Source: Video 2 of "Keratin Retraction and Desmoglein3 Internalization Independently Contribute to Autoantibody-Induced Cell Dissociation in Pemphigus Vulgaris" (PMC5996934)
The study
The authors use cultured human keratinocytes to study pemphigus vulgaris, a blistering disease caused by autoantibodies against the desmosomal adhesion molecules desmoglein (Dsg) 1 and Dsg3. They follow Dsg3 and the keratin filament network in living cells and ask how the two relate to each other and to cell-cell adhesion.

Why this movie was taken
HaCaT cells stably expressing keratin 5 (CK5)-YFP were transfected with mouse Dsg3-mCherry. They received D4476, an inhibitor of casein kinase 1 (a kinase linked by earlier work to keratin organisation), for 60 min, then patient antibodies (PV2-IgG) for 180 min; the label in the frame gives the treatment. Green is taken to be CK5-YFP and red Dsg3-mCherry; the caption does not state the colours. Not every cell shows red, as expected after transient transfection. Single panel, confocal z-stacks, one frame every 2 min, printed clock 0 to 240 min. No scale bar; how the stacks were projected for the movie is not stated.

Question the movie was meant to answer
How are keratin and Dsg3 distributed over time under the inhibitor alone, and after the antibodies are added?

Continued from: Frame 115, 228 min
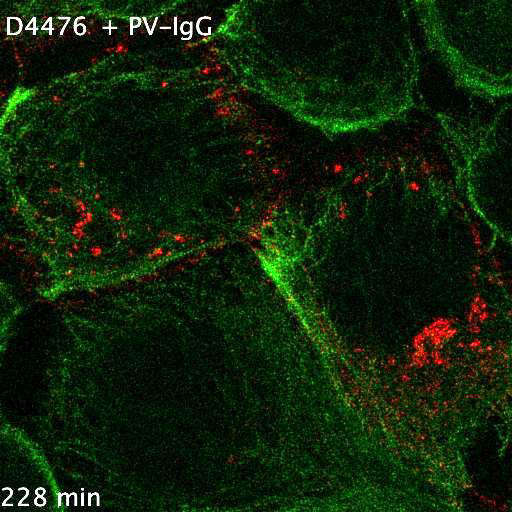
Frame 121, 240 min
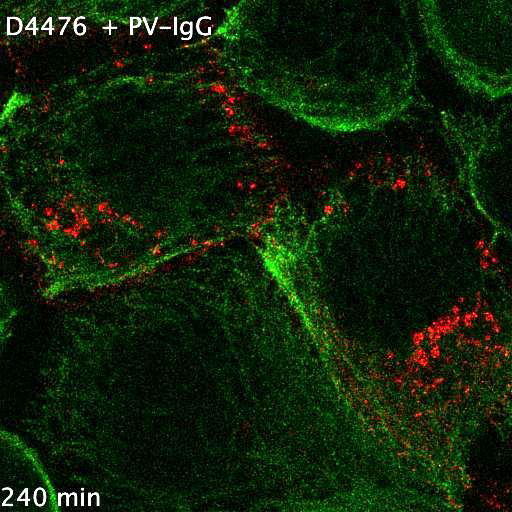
By 180 min of PV-IgG the cells still move Dsg3 vesicles between pools while their main keratin anchorages hold. In the second cell, the compact nuclear cap stretches from 230 min and by 236 min joins the outer group as one band along the nuclear edge. By 240 min this band loosens into distinct round puncta, probably endolysosomal or sorting vesicles separating along microtubules. A separate small group persists higher on the outer border. In the first cell, the nuclear-side group enlarges and puncta form a chain through the upper right flank, another redistribution of the kind seen before antibody.

CK5-YFP still splays from the three-cell corner, and Dsg3-mCherry still marks the first cell's lower border, though patchily. The movie therefore shows no sheet-wide keratin collapse. The gap at the second cell's lower outer flank is now at its largest, however, and wide margins remain around the non-expressing neighbour above, so local withdrawal or separation is likely. Patchy Dsg3 at the contacts may reflect some depletion. In the study's antibody-only movie, keratin drew in around an expressing cell within about an hour while Dsg3 stayed at its border. That cell received a different patient's IgG and no inhibitor, so the contrast only hints that D4476 protected the keratin here.

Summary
In these keratinocytes, Dsg3 holds neighbours together and is coupled through desmosomal plaque proteins to keratin, while vesicles carry a second Dsg3 pool. At 0 min under D4476, Dsg3-mCherry lined both expressing cells almost continuously, keratin bundles met a dense three-cell corner, and vesicles already crowded beside the nuclei. From 20 min, keratin-poor margins appeared around most cells. They varied abruptly with apparent focus, but a rim stood off the border of the non-expressing neighbour above at 34, 66, 110 and 240 min. Vesicles spread outward and regrouped throughout, with peaks at 14-18 and 50-58 min.

After PV-IgG at 60 min, this traffic continued and the three-cell corner stayed anchored. The gap in the second cell's keratin at 110 min later filled with fine filaments that lasted, apart from a brief interruption at 202-204 min, to the end. At that cell's lower outer flank, however, a gap almost free of keratin and Dsg3 opened from about 130 min and was largest at 240 min. Junctional Dsg3 weakened: along the first cell's lower border it was steady through the first hour, then fell, partly in steps shared with keratin at 66 and 110 min, to about half by 198 min, while vesicles stayed bright.

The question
The movie answers this partly. Under inhibitor alone, Dsg3 occupied continuous borders and mobile vesicles, while keratin kept its main anchorages but developed margins (0, 34 and 56 min). After antibody, keratin did not collapse across the sheet (138, 168 and 240 min), but withdrawal or separation was likely at one flank. Junctional Dsg3 probably declined, since it faded more than keratin late on and bright vesicles make uniform bleaching an incomplete explanation. Changing focus, bleaching, a shift of the field at 62 min and cell movement prevent firm quantification. In the study's antibody-only movie (Video S1), keratin at the rim of one expressing cell fell from about 0.9 to 0.5 of its interior level within an hour, while border Dsg3 became uneven but not dimmer. This contrast would fit protection of keratin by D4476, but it compares single fields with different patients' IgG. There is no inhibitor-plus-control-IgG movie and no adhesion measurement among the movies, so neither protection nor adhesion strength is established.

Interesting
The neighbour's keratin rim stood away from its border before antibody. D4476, imaging stress or viewing height could explain it; in ameloblastoma cells D4476 alone kept keratin from reaching the contacts within an hour [PMC4879633]. I am confident about the timing but not the cause. Full-height stacks with vehicle, a second casein kinase 1 inhibitor and a membrane marker would separate these.

The second cell kept keratin at the three-cell corner while a gap opened at its opposite flank. The corner may be a specially reinforced, load-bearing anchorage, and the flank a weaker contact that gives way. Both observations are clear, although drift brought some of the gap into view; the mechanical reading is a guess. Desmoplakin and membrane imaging, laser cutting of the bundle and tension sensors could test it.

Dsg3 vesicles repeatedly dispersed and regrouped beside the same side of the second cell's nucleus, before and after antibody. This suggests a stable sorting hub; I am fairly sure of the recurrence but not of the compartment. Golgi, Rab11 and LAMP1 markers, nocodazole, and pulse-labelled surface Dsg3 would identify it and separate uptake from delivery.

